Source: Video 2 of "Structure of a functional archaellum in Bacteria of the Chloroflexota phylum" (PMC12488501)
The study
The authors search bacterial genomes for genes of the archaellum, a rotary motility filament known from Archaea, and study Litorilinea aerophila, a heat-loving, filamentous, multicellular bacterium of the Chloroflexota that carries such genes and had been described as nonmotile. They examine its cells and surface filaments by light and electron microscopy.

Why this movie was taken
It is one of seven time-lapse movies of live cells. Cells were taken from semi-solid agar plates, incubated 90 min in filtered marine broth at 55 °C with shaking, diluted in prewarmed broth and imaged in a glass-bottomed dish on a microscope preheated to 55 °C. Single panel, phase contrast, 100x oil objective; no fluorescent marker, and no mutant or treatment is mentioned. The methods give a frame interval of 0.051 s and export at 30 frames per second; no clock is printed. Cells were tracked by software for analysis; whether any small coloured marks come from this is not stated. Scale bar 10 µm.

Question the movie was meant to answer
Do the cells move in liquid, and if so, which ones and how?

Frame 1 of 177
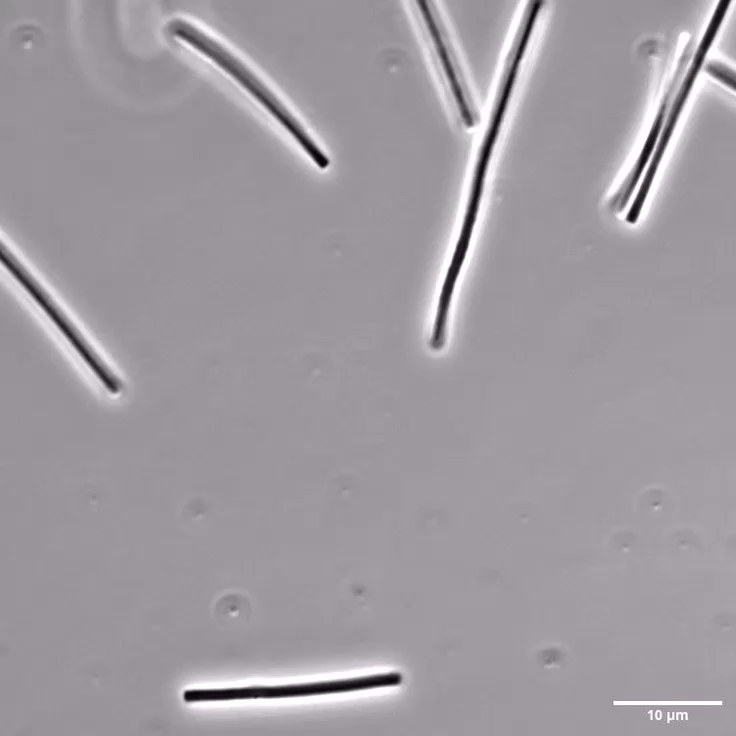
Litorilinea aerophila grows as multicellular filaments, rod-like cells joined end to end, and each dark strand here is probably one such chain or a fragment of it, although phase contrast does not resolve the walls between cells. The two filaments lying wholly in view are about 20 µm long and roughly 1 µm wide, while others run out of the field.

The genome carries archaellum genes. In Archaea, this machine resembles a type IV pilus but rotates: ATP hydrolysis at the membrane turns a thin helical filament, which pushes the cell through liquid. Single archaella are far too thin to see here, so the test is whether whole filaments travel at 55 °C. In about 9 s, Brownian motion should shift a 20 µm rod only a micrometre or two, so sustained travel along its axis would suggest propulsion, provided that neighbours do not drift with it.

At this moment, the filaments are intact and point in different directions, with no shared alignment that would suggest flow. Some are straight and some gently bent. The curved one is sharp at one end and slightly blurred at the other, so it probably tilts a little; the broad rings beside its blurred end look more like a separate object at another depth. Several filaments lie close together or cross near one another, possibly in contact. One frame cannot show which are swimming.

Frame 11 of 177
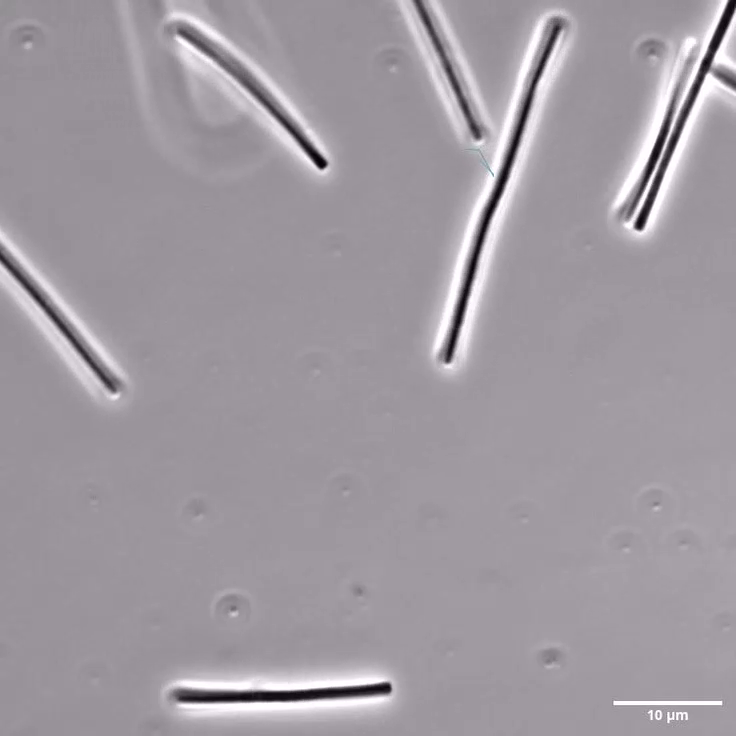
Some filaments are now propelling themselves, at several micrometres per second. The short filament near the scale bar slides about 2 µm lengthwise in roughly 0.35 s, then backs up more than 1 µm without turning around. This reversal suggests that its motors can switch rotation or that opposing ends compete; the frames cannot tell which. The long central filament, about 33 µm, advances along its axis by just over 1 µm in 0.5 s, while its bends shift and its leading end goes in and out of focus. Such wobble would fit a slightly bent body rolling against rotating archaella, though flexing is possible.

The two filaments on the left barely move and are probably stuck to the glass, so stage drift is excluded, and the reversal argues against steady flow. The rings beside the curved filament do belong to another, out-of-focus filament, which has moved roughly 8–10 µm past it. The thin line beside the central filament is probably a software track, not an archaellum.

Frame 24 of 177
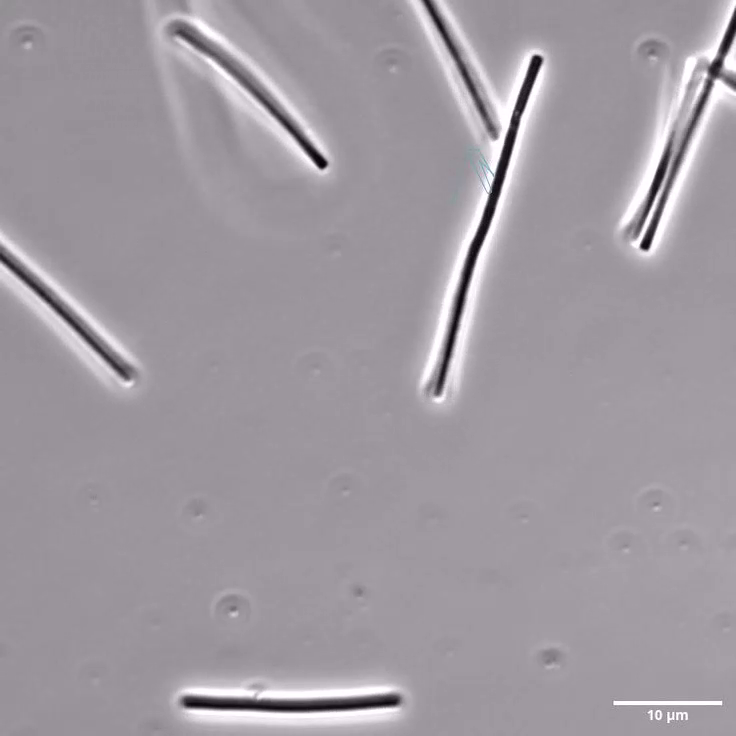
The central filament keeps swimming in the same direction and speeds up, advancing about 3.5 µm in 0.66 s, or roughly 5 µm/s. As it travels, its ends sweep from side to side and lose and regain focus at different moments, while its kink changes and returns about every 0.33 s. This strengthens the case for a bent body rolling about 3 times per second as it advances, probably as a counter-rotation to surface filaments too thin to see. The growing zigzag beside it supports the software-track reading.

Propulsion differs between filaments. The out-of-focus filament glides another 6–7 µm, whereas the short one near the scale bar moves forward, slips back and recovers, for a net gain of about 1 µm. The close pair advances together by 1–2 µm, so they may be attached, or both may be carried by the liquid.

The curved filament and nearby particles stay put. They are probably stuck to the glass, so they exclude stage drift but do not test for flow. I was wrong to call the lower left filament stuck throughout: its visible end swings sideways by nearly 2 µm late on, so any anchor probably lies elsewhere.

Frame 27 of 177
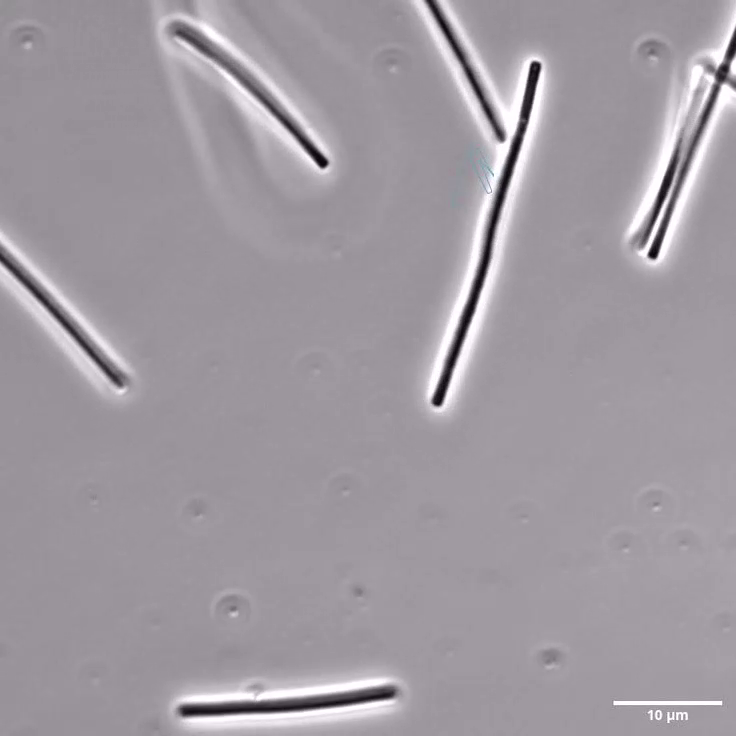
The filaments keep swimming without reversing over these 0.15 s, and the way they turn now says more about how. The central one advances about 0.8 µm, near its earlier pace, while its middle shifts sideways by over 1 µm, much more than its ends, and its leading end comes into sharp focus. This fits a bent body rolling by about half a turn, though flexing is not excluded. A small notch about 5–6 µm behind its trailing tip travels with it and coincides with a bend, so it may be a weaker junction between cells.

The short filament near the scale bar pivots about 5° with almost no net travel. The turn progresses in one direction and exceeds the 1–2° expected from Brownian motion, so unequal sideways thrust at its ends, probably from archaella, is likely. The close pair again moves together, by about 1 µm, partly sideways, and the lower left filament's end swings about a micrometre back. The curved filament remains still.

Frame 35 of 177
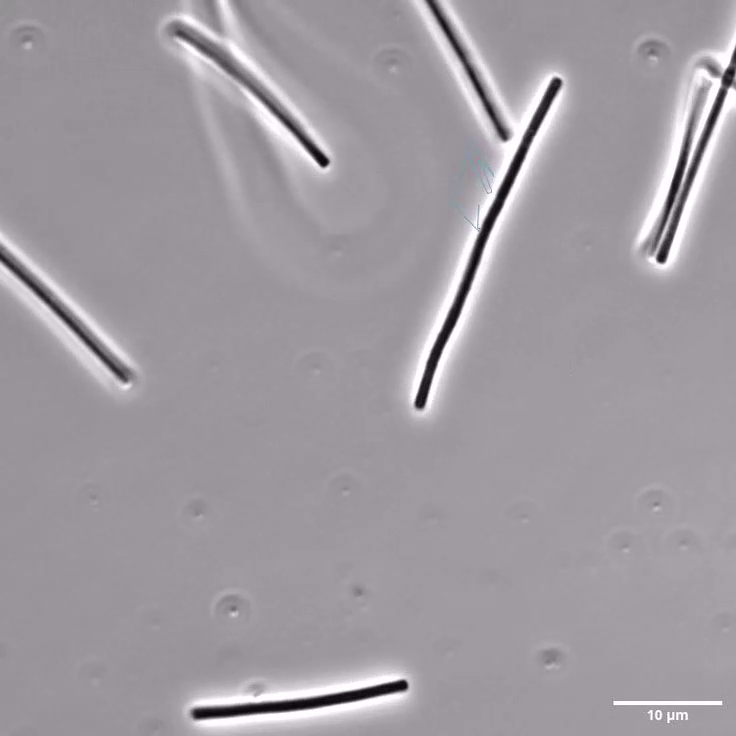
The central filament now turns more than it travels. It gains only about 1 µm in 0.4 s, roughly 2 µm/s compared with 5 µm/s earlier, and hesitates midway before moving on. Meanwhile its leading end sweeps sideways by about 2 µm and its axis swings about 7°. The visible kink shifts from mid-body to about 6 µm behind the leading tip, and the notch disappears at the end. A rigid, bent body rolling about its axis would explain both, since the notch would rotate out of profile, but flexing remains possible. Its slowing may reflect poorly coordinated motors or drag from the neighbour beside it, whose tip hardly moves.

The short filament edges forward about 1 µm, with a brief slip back, and levels into focus. The out-of-focus filament still glides 3–4 µm past the stationary curved one, so filaments in the same liquid differ in propulsion or freedom to move. The close pair again shifts sideways together, supporting attachment.

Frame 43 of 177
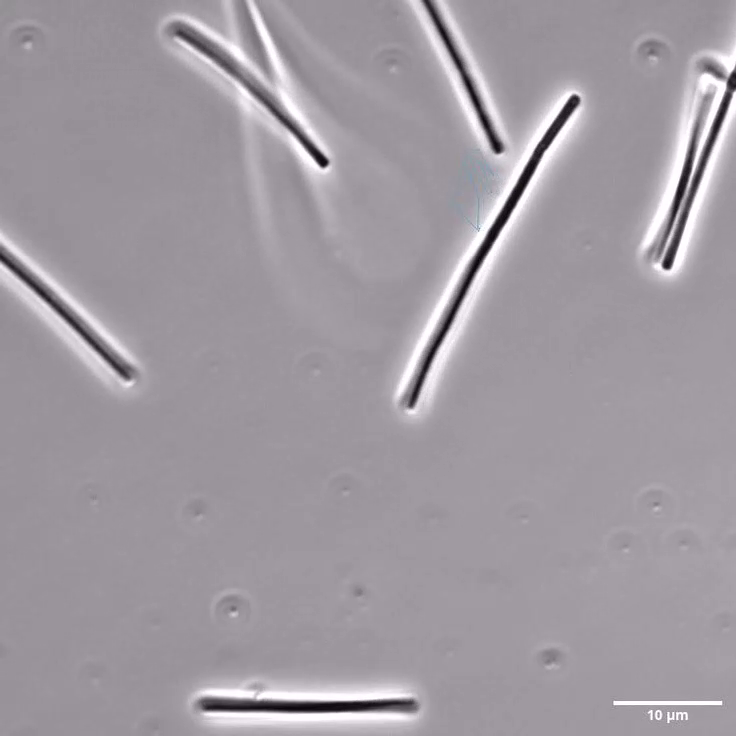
The central filament almost stops travelling but does not stop rolling. It makes no headway for about 0.2 s, advances about 1 µm, then slips partly back, for a net gain of under 0.5 µm in 0.4 s. Meanwhile its trailing end sweeps more than 2 µm sideways, and the notch reappears as the segment behind it tilts first to one side of the body axis, then back. The whole outline passes through slightly more than one cycle, as a fixed bend turning about once would do, though the junction may also flex.

The short filament turns roughly 8° and moves lengthwise by a little under 1 µm. Its gentle bow, which has faced the same side since the start, flattens in the image while both ends lose focus, as expected if the curve tilts out of the focal plane. It has not turned over, so it has rolled by part of a turn at most.

The neighbour's tip, nearly still before, advances over 1 µm as the central filament swings away, so contact may have hindered or pushed either one. The out-of-focus filament shifts several micrometres past the still stationary curved one. All this fits rotary propulsion, but does not identify the motor.

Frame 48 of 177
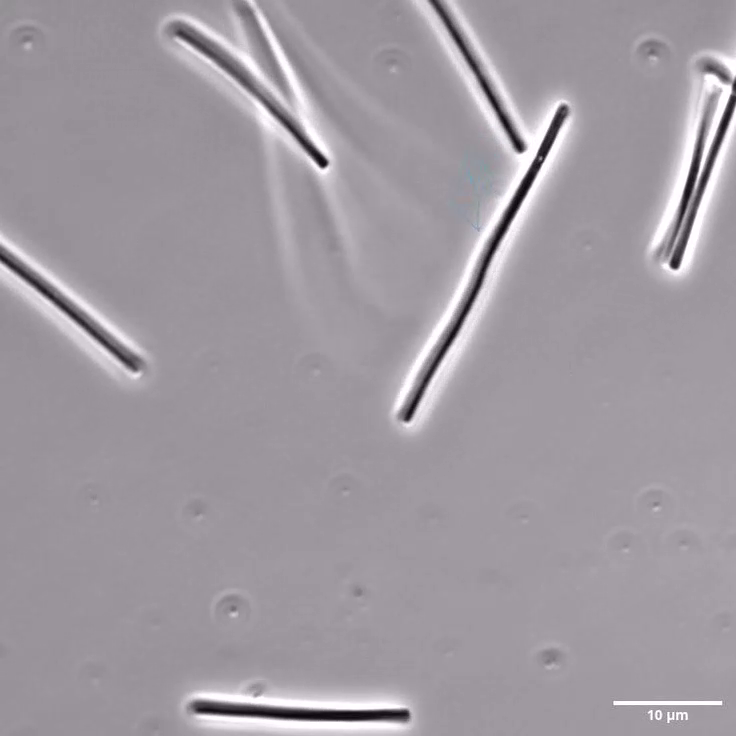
The central filament is swimming again: both ends advance about 1.3 µm lengthwise in 0.25 s, close to its earlier 5 µm/s, so the stall was temporary. As it recovers thrust, its trailing segment tilts to the other side of the body axis and comes nearly back into line. The notch at its base dims and reappears as a bright spot within the body about 0.2 s later. This fits a bent chain rolling by about 0.7 of a turn, just under 3 turns per second, much as it did while stalled.

The neighbour pivots about 5°, its tip swinging roughly 2 µm toward the central filament, mostly in one abrupt step. Contact, hydrodynamic coupling or its own rolling could explain this. Meanwhile, the short filament slips less than 1 µm, partly against the direction in which the close pair and the out-of-focus filament move, so a uniform flow alone cannot explain the scene. The curved filament stays fixed.

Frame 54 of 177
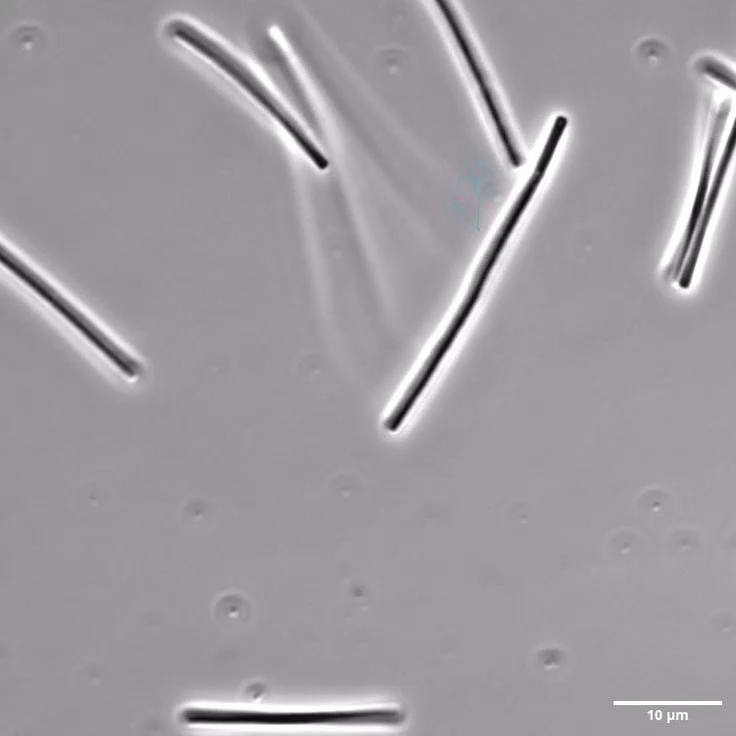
The central filament holds its recovered thrust, advancing about 1.2 µm lengthwise in 0.3 s, or roughly 4 µm/s. As it swims, its trailing tip blurs and sharpens, and the notch fades and reappears beside a renewed bend. Its outline passes through nearly nine-tenths of a cycle, so the chain still rolls just under 3 times per second.

The short filament rocks a few degrees back and forth while shifting just over 1 µm, and its bow changes but keeps the same side. It therefore tilts to and fro without completing a roll, so part of its earlier pivoting may also have been tilting.

The out-of-focus filament is fastest, at over 10 µm/s, and its rear tip is now in view. The close pair again moves as a unit, nearly 2 µm obliquely, in much the same direction, so flow may carry both. The neighbour pauses, then advances over 1 µm to the central filament's flank without visibly deflecting it.

Some shared drift is therefore likely, but it cannot make the central filament roll or send the short one the other way.

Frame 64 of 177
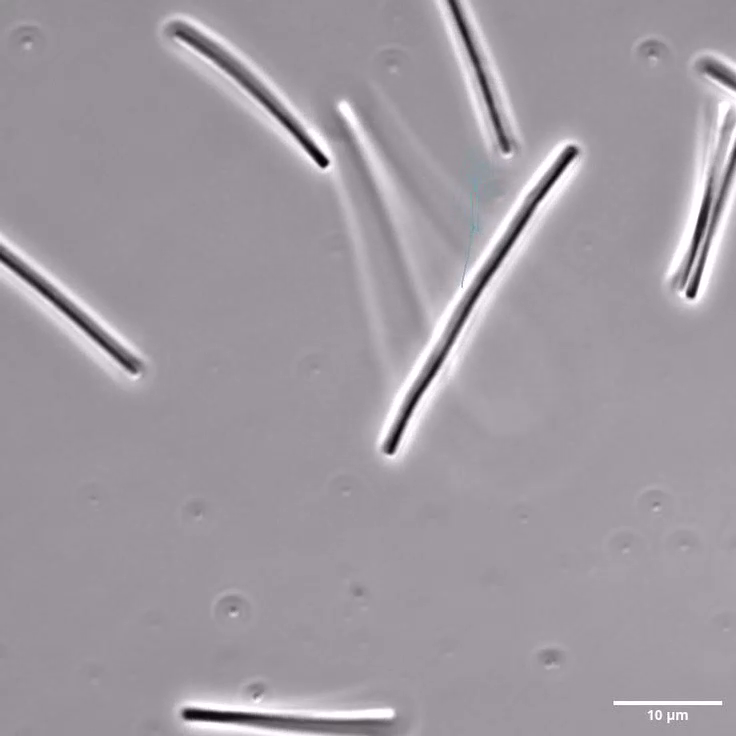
The central filament keeps swimming at about 4 µm/s, advancing 2 µm in 0.5 s, and now comes close to repeating an earlier shape. Its trailing segment straightens, then tilts back to its starting side as the notch reappears after 0.35–0.4 s. Such recurrence favours rolling of a bent chain at 2.5–3 turns per second, a little slower than my last estimate, probably balancing the torque of rotating archaella.

The neighbour reverses, its tip withdrawing over 1 µm while swinging sideways with a similar rhythm, from its own rolling or coupling to the central filament. Its retreat opposes the pair's continued drift, which weakens a common-flow explanation.

The out-of-focus filament accelerates to about 18 µm/s and passes across the central one, which keeps its course, so they are probably at different depths. The short filament rocks without net travel: one end stays put while the other defocuses and appears shorter, suggesting rotation with a loosely anchored end or poorly directed thrust.

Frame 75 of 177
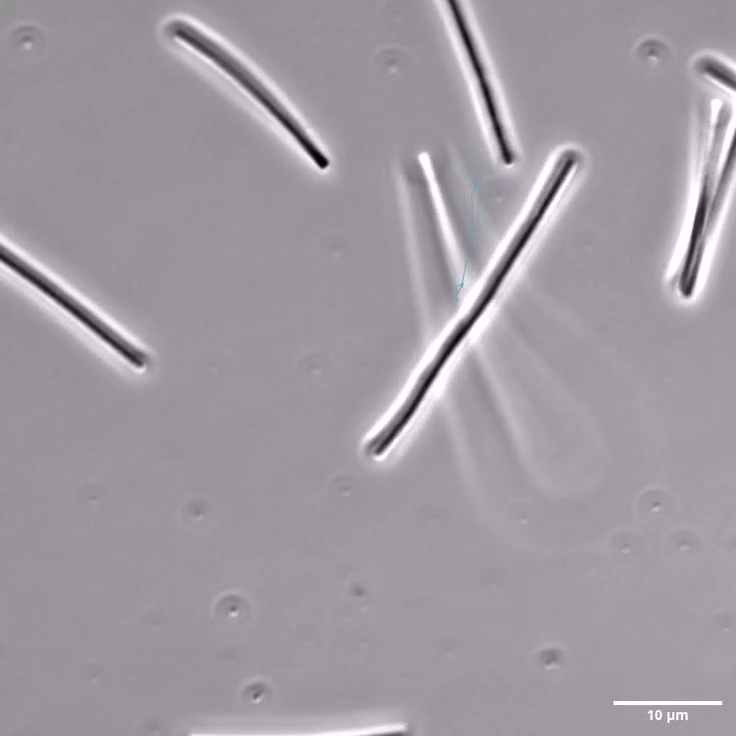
The central filament keeps rolling but loses most of its forward progress, so rotation and travel are not tightly coupled. It gains over 1 µm lengthwise in about 0.4 s, then slips back by up to 0.8 µm, for a net rate of only about 1 µm/s. Meanwhile its trailing end sharpens, its notch returns, and the later defocused, bent shapes also recur. This second repeat supports rolling in one direction at about 2.6 turns per second, through the slip as well. Opposing thrust along the chain, or contact with the neighbour, whose tip also advances and then partly retreats, could explain the stall.

The out-of-focus filament travels about 9 µm, roughly 15 µm/s, in fast and slow phases, and moves almost as much sideways as lengthwise. Thrust along its axis cannot produce that sideways part, so local flow probably carries it, although wobble could contribute; the fixed curved filament, being at the glass, does not exclude flow.

The short filament shifts sideways by 1–2 µm along its whole length toward the edge of the field, so I should drop my suggestion that one end was anchored. This broadside shift also fits drift.

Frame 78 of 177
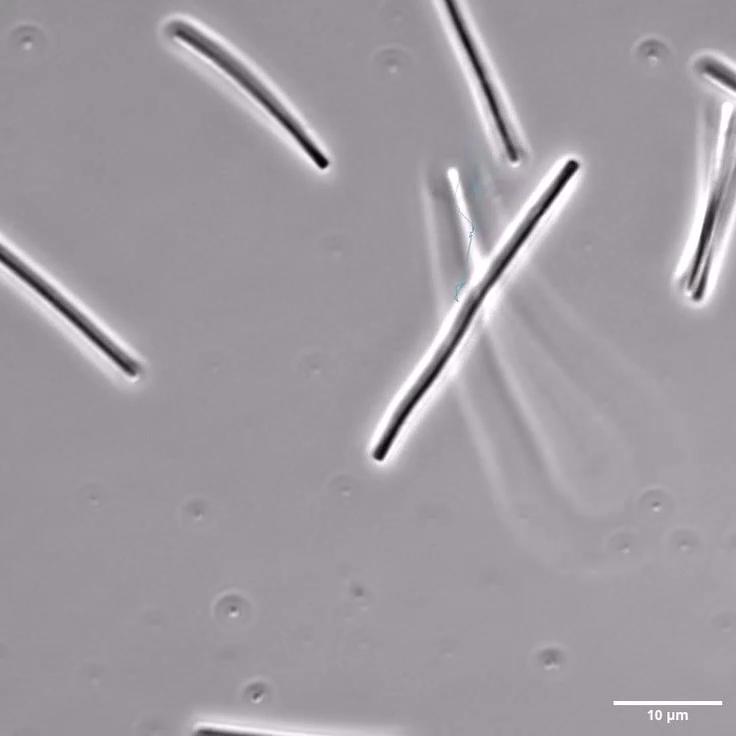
The central filament starts to recover from its stall while continuing to roll. It holds position at first, then gains roughly 0.4 µm lengthwise, most of it in the last 0.1 s. Both blurred ends sharpen together as its bends become more pronounced, and the notch near the trailing tip seems to pass from one flank toward the other before fading. A rigid, bent chain turning through about half a revolution would produce all of this, though some flexing could add to it.

The out-of-focus filament moves about 3 µm (about 20 µm/s) in two bursts separated by a near pause, still partly sideways. Flow at its depth probably carries it, with wobble of the visible tip making the steps uneven. The short filament pivots several degrees at the edge of the field, and the lower left one's end swings more than 1 µm sideways, then stops. The close pair shifts sideways by about 1 µm, and its lower tips now appear separately, as if the two filaments were turning together. The curved one stays fixed.

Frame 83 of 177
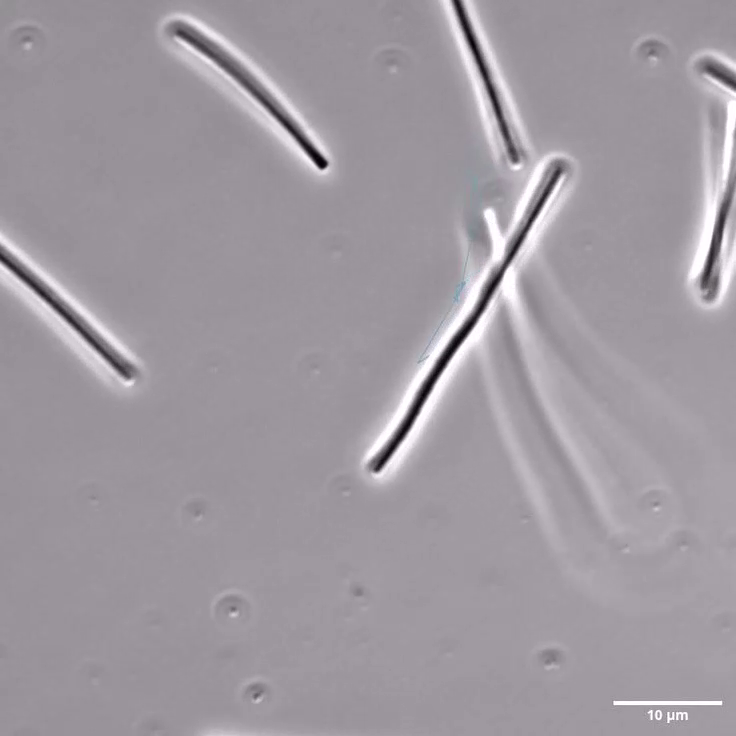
The central filament regains its thrust, advancing about 1 µm lengthwise in 0.25 s, close to its earlier 4 µm/s, so the stall was again temporary. As it travels, its trailing end blurs and then sweeps over 1 µm sideways while its bends change from a shallow curve to a wavier outline, as expected from a bent chain turning through about half a revolution.

The out-of-focus filament moves about 5 µm (near 20 µm/s), still crossing the central one without visibly deflecting it. Its rear tip advances almost 1 µm per frame with little sideways motion, then swings aside by nearly 2 µm in the last step without advancing. Wobble or rolling could cause such a sidestep, added to whatever thrust or flow carries the body. The close pair shifts about 1 µm sideways and its separate tips merge into one blurred end, again suggesting joint rotation. The short filament slips almost out of view, while the curved one stays fixed.

The software track jumps roughly 8 µm in one frame, which no filament does; overlap probably confused the tracking.

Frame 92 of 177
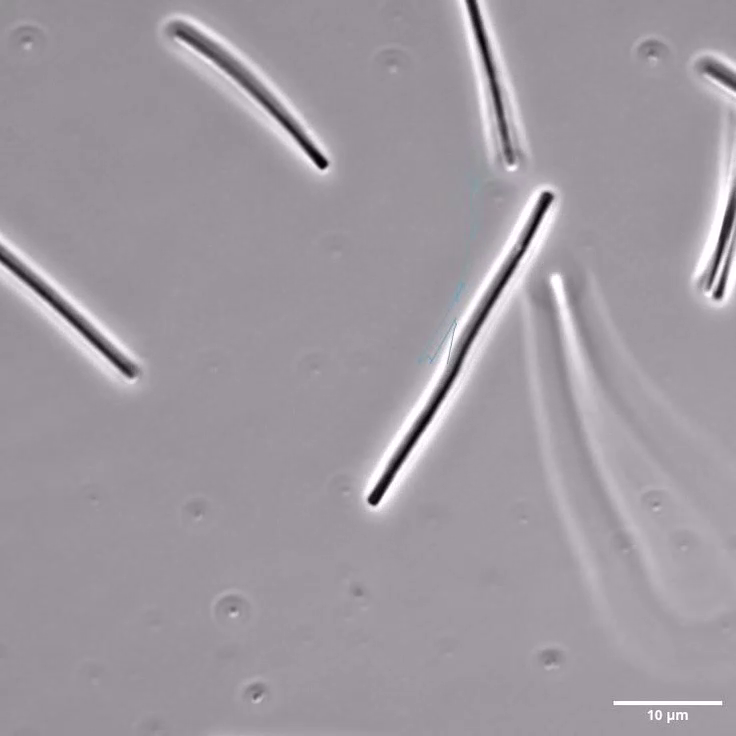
The central filament swims at its fastest yet, advancing about 2.7 µm in 0.46 s (nearly 6 µm/s), with both ends gaining equally. Its trailing end blurs, sharpens and blurs again after about 0.3 s, then the notch returns as a bend and a bright spot within the body. Rolling at about 3 turns per second therefore continues at much the rate seen during the stall, so thrust varies more than rotation, perhaps through changing drag or motor coordination.

It has now slid past its neighbour's tip, which stays nearly still while the neighbour's body pivots about 6° despite a gap of roughly 4 µm. Direct contact between their bodies is thus unnecessary for this turn.

The out-of-focus filament moves about 8.6 µm (19 µm/s), mostly lengthwise, and clears the central one, which keeps its course, supporting different depths. The close pair's tips separate again, consistent with joint rotation, while the curved filament stays fixed.

